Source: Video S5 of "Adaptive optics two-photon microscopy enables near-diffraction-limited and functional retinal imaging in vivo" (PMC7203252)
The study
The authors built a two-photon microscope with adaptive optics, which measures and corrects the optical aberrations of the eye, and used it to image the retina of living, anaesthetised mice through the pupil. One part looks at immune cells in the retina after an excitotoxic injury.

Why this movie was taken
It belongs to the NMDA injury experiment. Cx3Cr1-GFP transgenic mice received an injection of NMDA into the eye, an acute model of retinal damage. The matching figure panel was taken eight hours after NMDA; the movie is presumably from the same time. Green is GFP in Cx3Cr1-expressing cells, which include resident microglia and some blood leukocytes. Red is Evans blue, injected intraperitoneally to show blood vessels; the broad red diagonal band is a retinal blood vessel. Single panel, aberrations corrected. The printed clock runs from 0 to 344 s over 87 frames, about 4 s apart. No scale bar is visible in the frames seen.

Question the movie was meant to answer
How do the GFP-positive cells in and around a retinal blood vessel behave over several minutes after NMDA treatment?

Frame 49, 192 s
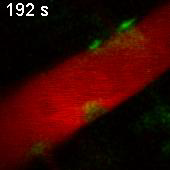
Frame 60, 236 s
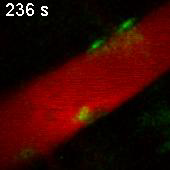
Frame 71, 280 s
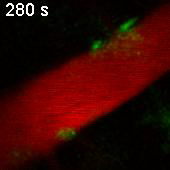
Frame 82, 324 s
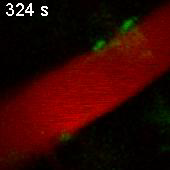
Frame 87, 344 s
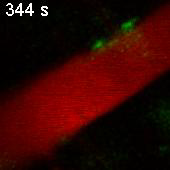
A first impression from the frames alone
The leading leukocyte fades on the plasma border, where an earlier crawler stayed visible: possible start of diapedesis. Seen: from 284 to 344 s this cell stops advancing, shrinks, sits closer to the dark edge of the plasma and loses almost all GFP over tens of seconds. The first rounded cell was clearly visible at nearly the same site at 60-76 s, and the compact cells fade far less, so a fixed optical shadow or general bleaching explains the loss poorly. Known: crawling monocytes can stop at a junction before crossing the endothelium. Inference: the cell may be entering the wall, or crawling around its curve out of the plane. The notes mention diapedesis but do not use the earlier cell as an internal control. No cell is seen emerging outside.

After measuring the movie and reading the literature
Crawling immune cell fades at vessel wall
In one movie, one white blood cell crawling in a mouse retinal vessel stopped at the wall and lost most of its signal in about 40 seconds, more likely by slipping out of the imaged slice than by passing through the wall, though without depth images neither is proved.

What cannot be tested comes first: this is one plane without depth or a junction label, so whether the cell left the slice or entered the wall is inferred. The finding rests on 1 of 2 rounded cells in 1 movie; the other four movies contain no such cells.

The fade itself is seen. After a quick move along the lower wall the cell settles at about 264 s and shifts only some 3 µm afterwards. Its GFP relative to the compact cells holds near 80-86 until 300 s and falls to 22 by 340 s. The compact cells, a faint extravascular spot and red registration are steady over this time, so bleaching or a whole-field focus change is unlikely, although the GFP region at the right edge does dim.

The earlier crawler is a weak control. It was bright at nearly the same place, but 7-8 pixels from the plasma border against 1-2 for the fading cell, and it too lost most of its signal as it moved on.

The fading cell's own history is more useful. A dim patch crosses the projected vessel from 24 s, brightens about fivefold at the lower wall, and the rounded cell draws together from that cluster at 220-248 s. I infer that a cell on the roof or floor of the vessel crawled into the plane. When out of plane the patch measured 16-25, the level at which the rounded cell ends. Leaving along the curved wall would continue that movement.

Plasma agrees in part. The border is indented while the cell lies flattened, and returns to its no-cell position in the last two frames. The body therefore left the imaged lumen, outward or in depth, and no green gathers outside.

Two measurements go against a simple exit from the plane. The cell stays on the border where a small inward shift is expected, and it narrows along the wall, from 4.7 to 2.7 pixels, but not across, while the earlier crawler dimmed without narrowing. A change of shape or a start of diapedesis would fit these better. I put exit from the section at about 58% and early diapedesis at about 25%.

The paper's Fig. 3f ends at 240 s, before the fade, and the text reports only migration along the vessel. Crawling, pausing and transmigration in mouse retinal venules are already published (PMC7556865). What remains is a single unresolved cell, which a z-stack could decide.

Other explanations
1. Early diapedesis at this site (about 25%). For: arrest, flattening with about 2 µm border indentation, then narrowing along the wall while staying on the border. Against: no extravascular GFP in plane, complete border recovery, and the film ends at 344 s. It would need an exit above or below the plane. Needed test, not possible here: z-stack with a junction label.
2. Local axial shift at the lower wall (about 10%). For: A and the right-hand GFP region also dim. Against: compact cells, faint spot and red registration are steady over the fade.
3. Detachment or fragmentation into flow (about 5%). Against: gradual loss over about 10 frames at a fixed position.
4. Bleaching (under 2%): compact cells are flat over the same interval.

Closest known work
Nearest: PMC7556865 (passages opened), adaptive optics in inflamed mouse retina. Same: leukocytes crawl and pause at a retinal vessel wall. Differs: LPS, phase contrast, and trans-endothelial migration actually seen. What is left as new is only one fading Cx3cr1-GFP cell after NMDA, with its cause unresolved.
- PMC5332504 (passages opened): CX3CR1-GFP monocytes crawling inside spinal cord vessels in EAE. Same label and crawling; other organ and disease.
- PMC5742122 (passages opened): review; perpendicular patrolling, and arrest and extravasation under certain inflammatory conditions.
- PMC7662115 (passages opened): CX3CR1-GFP monocyte extravasation in cremaster; GFP-high and GFP-low are different cells, not a fade within one.
- PMC12541322 (passages opened): transpupillary two-photon imaging of retinal microglia in diabetic mice.
- PMC9334526 (opened): my search words gave no passages, so only the abstract opening was read; retinal CX3CR1-GFP cells after artery occlusion.
- PMC6581778: search result only.

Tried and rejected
- Summed dye deficit over a large area: no-cell SD about 43, as large as most of B's values.
- Drift-corrected dye deficit stays at 0.16-0.24 to the end, which would favour a cell still displacing plasma. Uncorrected, the disc returns to 0.65-0.66 against a no-cell 0.69 ± 0.06. The green-based correction shifts late frames by up to 1.65 px where red shows under 1 px, so I used uncorrected data.
- The border at B's site was also indented at 0-30 s with A's centre over 14 px away, so indentation is not specific to B.
- GFP against wall distance for both cells: A never comes within 3 px of the border, so there is no overlap where B fades fastest.
- Automatic tracking of B fails at 248-256 s as it separates from the remnant; single frames show the separation.
- My earlier statement that control borders move about 2 px or less was too strong: over the whole movie 3-frame means range over about 3 px.

